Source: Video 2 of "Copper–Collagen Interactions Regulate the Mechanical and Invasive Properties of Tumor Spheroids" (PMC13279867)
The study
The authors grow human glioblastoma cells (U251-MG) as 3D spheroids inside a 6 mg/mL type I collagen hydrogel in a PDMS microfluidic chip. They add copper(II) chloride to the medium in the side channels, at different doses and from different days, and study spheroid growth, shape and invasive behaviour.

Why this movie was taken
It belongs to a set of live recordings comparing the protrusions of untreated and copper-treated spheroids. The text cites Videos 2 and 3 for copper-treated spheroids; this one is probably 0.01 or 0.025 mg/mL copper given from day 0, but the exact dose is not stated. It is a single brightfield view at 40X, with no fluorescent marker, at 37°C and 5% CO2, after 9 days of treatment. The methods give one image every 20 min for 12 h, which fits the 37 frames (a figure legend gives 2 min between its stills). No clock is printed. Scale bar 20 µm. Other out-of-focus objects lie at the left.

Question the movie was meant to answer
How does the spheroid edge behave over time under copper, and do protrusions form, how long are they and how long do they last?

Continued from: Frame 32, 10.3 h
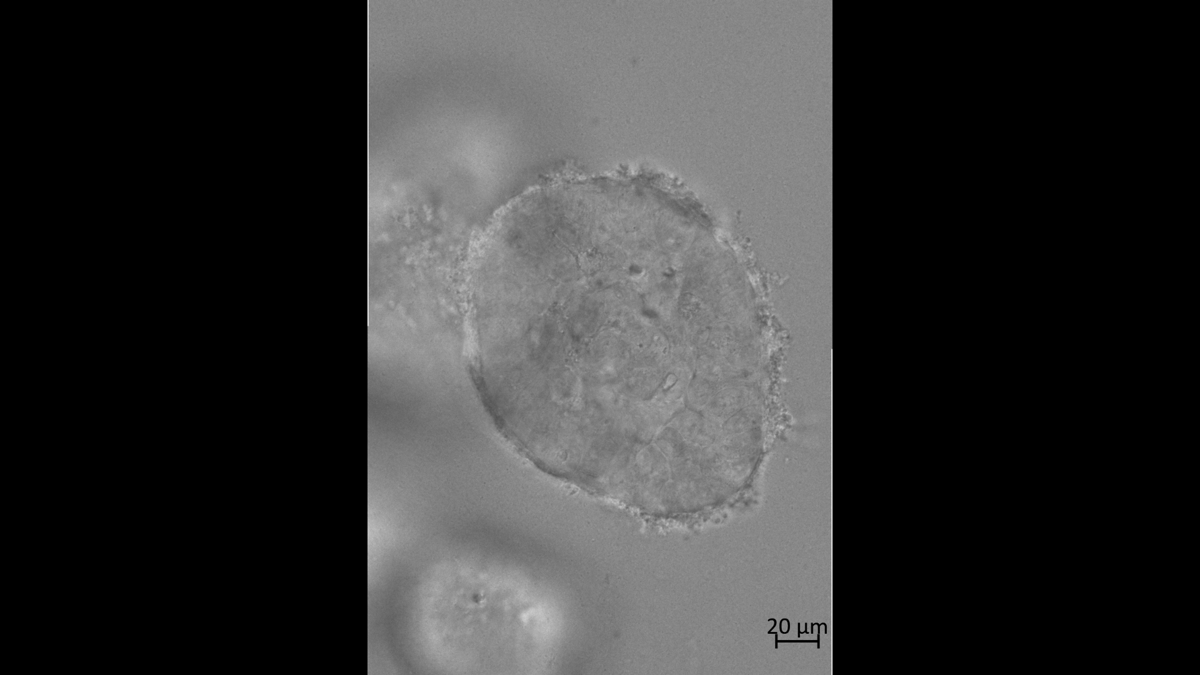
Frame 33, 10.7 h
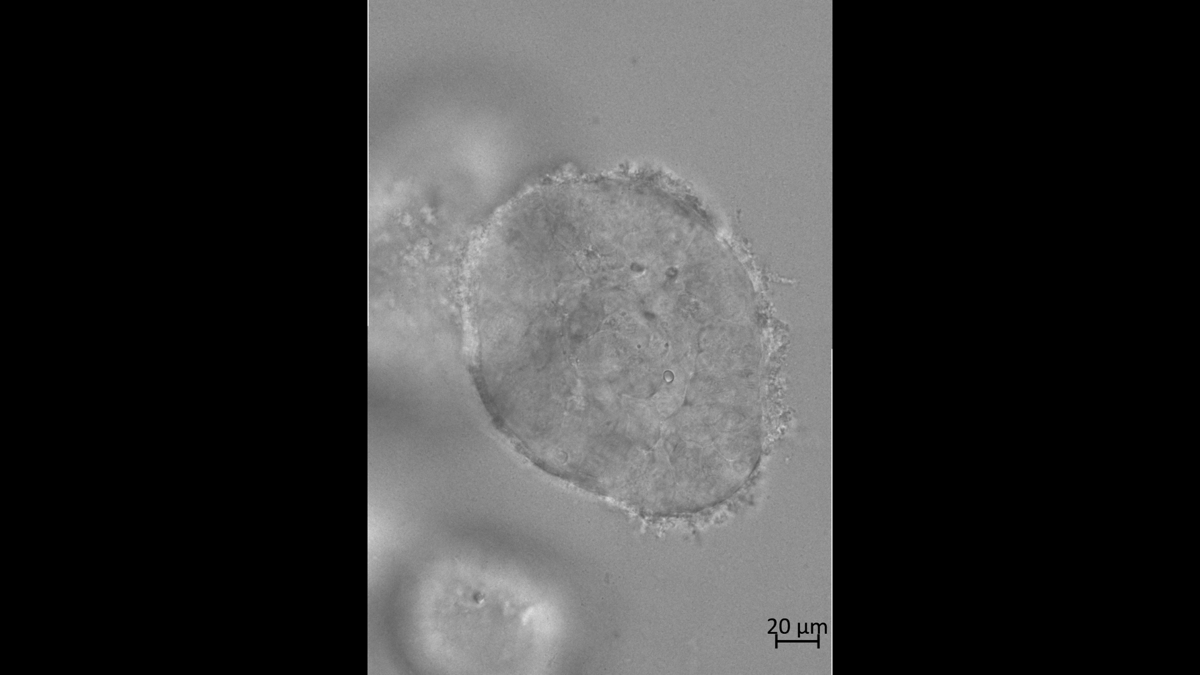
The rim cells re-extend a probe on the upper flank, so the shortening seen at 10.3 h was only a pause. The clumped, beaded branch there, about 13 µm long, becomes a thinner, straighter spike reaching roughly 18 µm into the collagen within 20 minutes. This fits actin-driven extension, or a branch pulled taut by a grip on the collagen, although a beaded strand swinging into the focal plane could look similar. The collapsed strand lower on this flank does not regrow, and no cell body enters the spike. The dark-tipped stalk above it still stands, and at the lower margin a faint slanted shadow appears beside the small clump, perhaps a projection just out of focus.

Inside, the teardrop rounds into a sharply bounded body about 5-6 µm wide, much as the body at this site looked at 8.7 h. Repeated rounding favours a fluid-filled vacuole or internal bleb, shaped by membrane tension, over a simple intercellular gap. The branching border line breaks up, and curved outlines appear nearer the centre. Neighbouring out-of-focus objects also change in sharpness, so a focus shift probably contributes, and cell rearrangement cannot be separated from it here.

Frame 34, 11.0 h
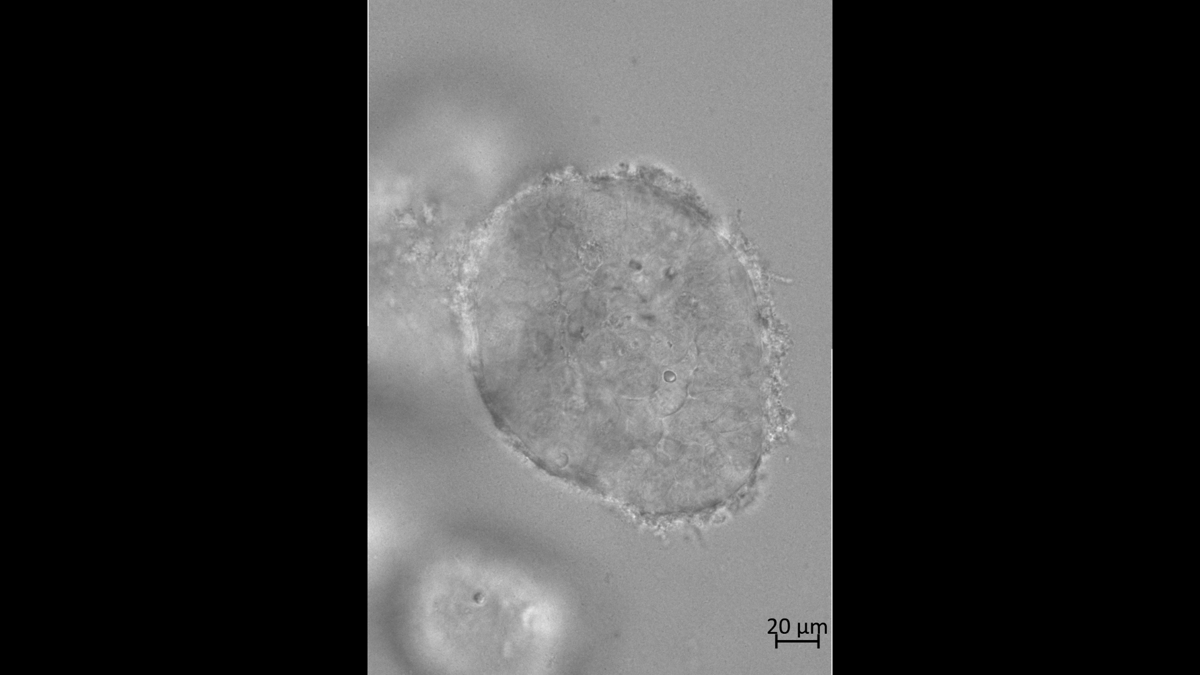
The rim cells hold the upper-flank spike rather than extending it. It loses its small side prong and becomes a smoother, slightly thicker rod about 15 µm long, down from 18 µm. Surviving the next frame as one rod favours a real protrusion, probably actin-filled, over a chance string of debris, but no cell body follows it. At the lower margin, the faint slanted shadow of 10.7 h is now a clearer thin projection, though still slightly blurred, about 10 µm long, another short probe like the one near 5.0 h.

Inside, the vacuole-like body keeps its place and size at the edge of a rounded cell whose curved border is now clearer, so that cell has barely moved. On the opposite side, a chain of cell borders with a branched junction above it comes into view. A granular cluster that was already there now shows a rounded outline about 11 µm across, possibly a vesicle-rich or dying cell. The nearby rim blurs as these borders sharpen, so a focus shift probably explains much of this.

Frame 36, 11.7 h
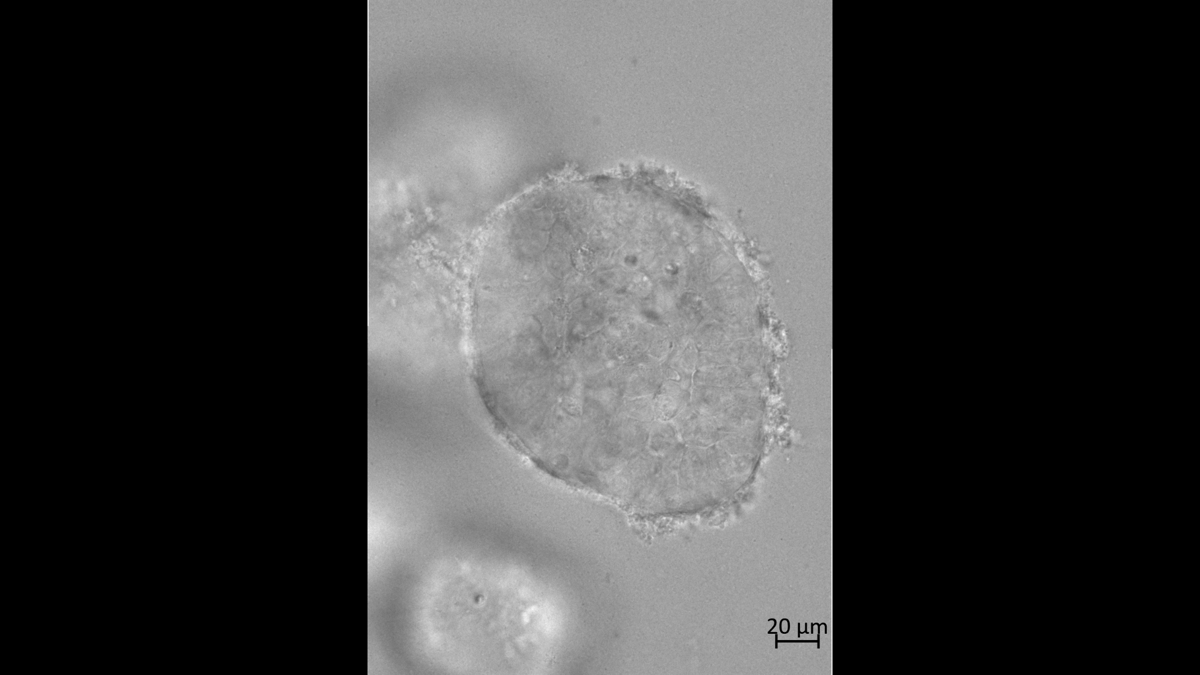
The rim cells lose the upper-flank spike, so this probe also fails to become an invasion route. The roughly 15 µm rod is gone by 11.3 h, with only specks beyond the fringe, and at 11.7 h one speck remains near its former tip. This fits rapid retraction that left a fragment stuck to collagen, or breakage of the strand. The fringe near its base thickens. On the lower margin, the slanted projection shortens to a blurred stub by 11.3 h and is gone by 11.7 h, while a neighbouring granular tuft gathers and reaches about 12 µm.

Inside, the vacuole-like body fades to a small remnant by 11.3 h and reappears as an angular notch beside the same rounded cell. It may have collapsed, as it seemed to at 9.0 h, or slipped out of focus, and the notch keeps the intercellular-gap reading open. Below it, cell borders join into a branching chain outlining several cells. Neighbour exchange is possible, though a focus shift could explain much of this. The spheroid stays cohesive.

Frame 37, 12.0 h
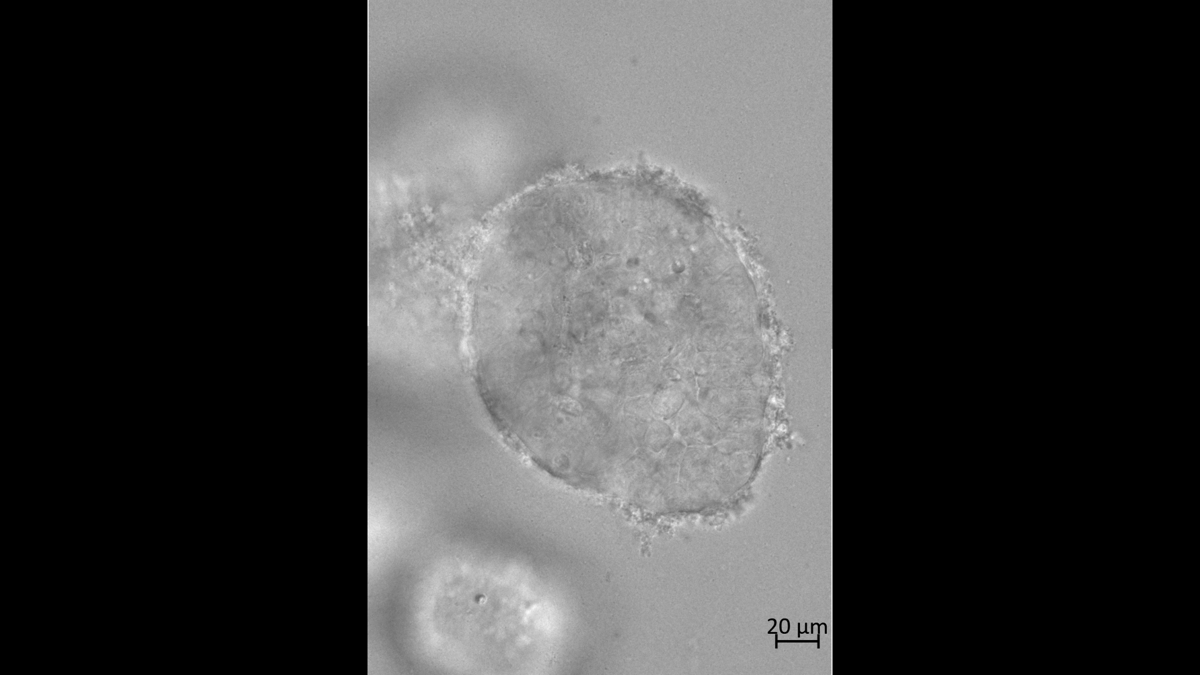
The rim cells end the recording by building another probe. On the lower margin, the tuft that reached about 12 µm at 11.7 h becomes a thin, beaded stalk with small side branches, reaching about 17-18 µm into the collagen. This fits actin-driven extension, though a trailing string of blebs or fragments is not excluded. The specks beyond the upper flank remain after the spike's loss, consistent with residue stuck to collagen.

Inside, cell borders sharpen around the same three-way junction, whose arms now join into a clearer network outlining several rounded cells. Because the junction and cells barely move, better focus probably explains this more than neighbour exchange. The angular notch now appears as a closed oval about 8 µm long, which weakens the gap reading at 11.7 h and makes a vacuole plausible again.

Over 12 h, the cells repeatedly made probes up to about 20 µm, most lasting from under an hour to two hours, while a dark-tipped stalk on the upper shoulder has stood since 9.3 h. None visibly became an invasion route. Meanwhile the body's outline in this plane has grown by about 12-14% in area. This movie alone has no untreated comparison, so none of this can be attributed to copper.

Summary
U251-MG cells form a cohesive aggregate. Cell-cell adhesion and cortical tension probably keep it rounded, while rim cells test the collagen with short projections. Over 12 h the surface remodelled repeatedly, and no cell visibly left in this plane. One stretch of flank kept producing probes: a tuft that merged by 2.0 h, a branching tuft of about 17 µm at 4.3 h that compacted, and a slender strand that appeared at 7.3 h, reached at least 20 µm by 8.7-9.0 h and was lost by 9.7 h. Elsewhere, a shoulder spike at 2.3 h drew back into a knob, an upper-flank spike reached 18 µm at 10.7 h and was gone by 11.3 h, and a final probe stood about 17-18 µm off the lower margin at 12.0 h. Extension and withdrawal favour live, probably actin-driven activity, but specks left in the collagen suggest that some fragments were shed. Meanwhile the body's outline grew by about 12-14% in area. Inside, cell borders changed continually and one vacuole-like body rounded and flattened repeatedly at one site, but focus shifts make neighbour exchange uncertain.

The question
The movie partly answers it. Protrusions do form: short tufts of 10-17 µm and thinner strands or spikes of about 17-20 µm (2.3, 9.0, 10.7 and 12.0 h). Most slender ones lasted from under an hour to about two hours, but a dark-tipped stalk about 10 µm off the upper shoulder stood from 9.3 h to the end, and tufts could persist as compacted clumps. None carried a cell body outward, so the edge probes without visible invasion. The 9.0 h strand ends near the image edge, so its length is a minimum, and the 12.0 h probe's lifetime is cut off. Twenty-minute sampling misses faster events, and one focal plane misses others. In Video 1 of the same set, probably the untreated control, spheroids carry processes of roughly 85-100 µm, some lasting the whole recording. The short, transient probes here would fit reduced invasive extension under copper, but that video's condition is inferred, this dose is uncertain and each is a single field.

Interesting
1. The spheroid's outline enlarges steadily from about 3 h. The upper edge moves out about 9 µm and the lower edges 2-4 µm, widening the body by roughly 5-10% depending on direction, while a speck lodged in the collagen stays put from 8 h, so stage drift is not the cause in that period. Growth, swelling, flattening or a focal plane nearer the widest section could explain it. Confidence in the enlargement in this plane is moderate, in true growth low; z-stack volumes with a division marker would test it.

2. Granular material becomes more conspicuous between the spheroid and its upper out-of-focus neighbour, gradually from about 5 h and most clearly at 9.0-12.0 h. The aggregates might be extending toward each other along strained collagen, or shedding debris, but the neighbour itself sharpens over the same hours and may simply be coming into focus. Confidence is low; membrane and death dyes with collagen reflection imaging would separate these.

3. Projections recur on the right flank, upper shoulder and lower margin, while the lower-left rim stays mostly bare. On the right flank, the early tuft, the branching tuft and the long strand all arose within about 15 µm of rim. Rim cells may differ in contractility, or local collagen may differ. The pattern is moderately certain in this plane, its cause unknown. Live F-actin and myosin reporters, collagen imaging and an Arp2/3 or ROCK inhibitor could test it.

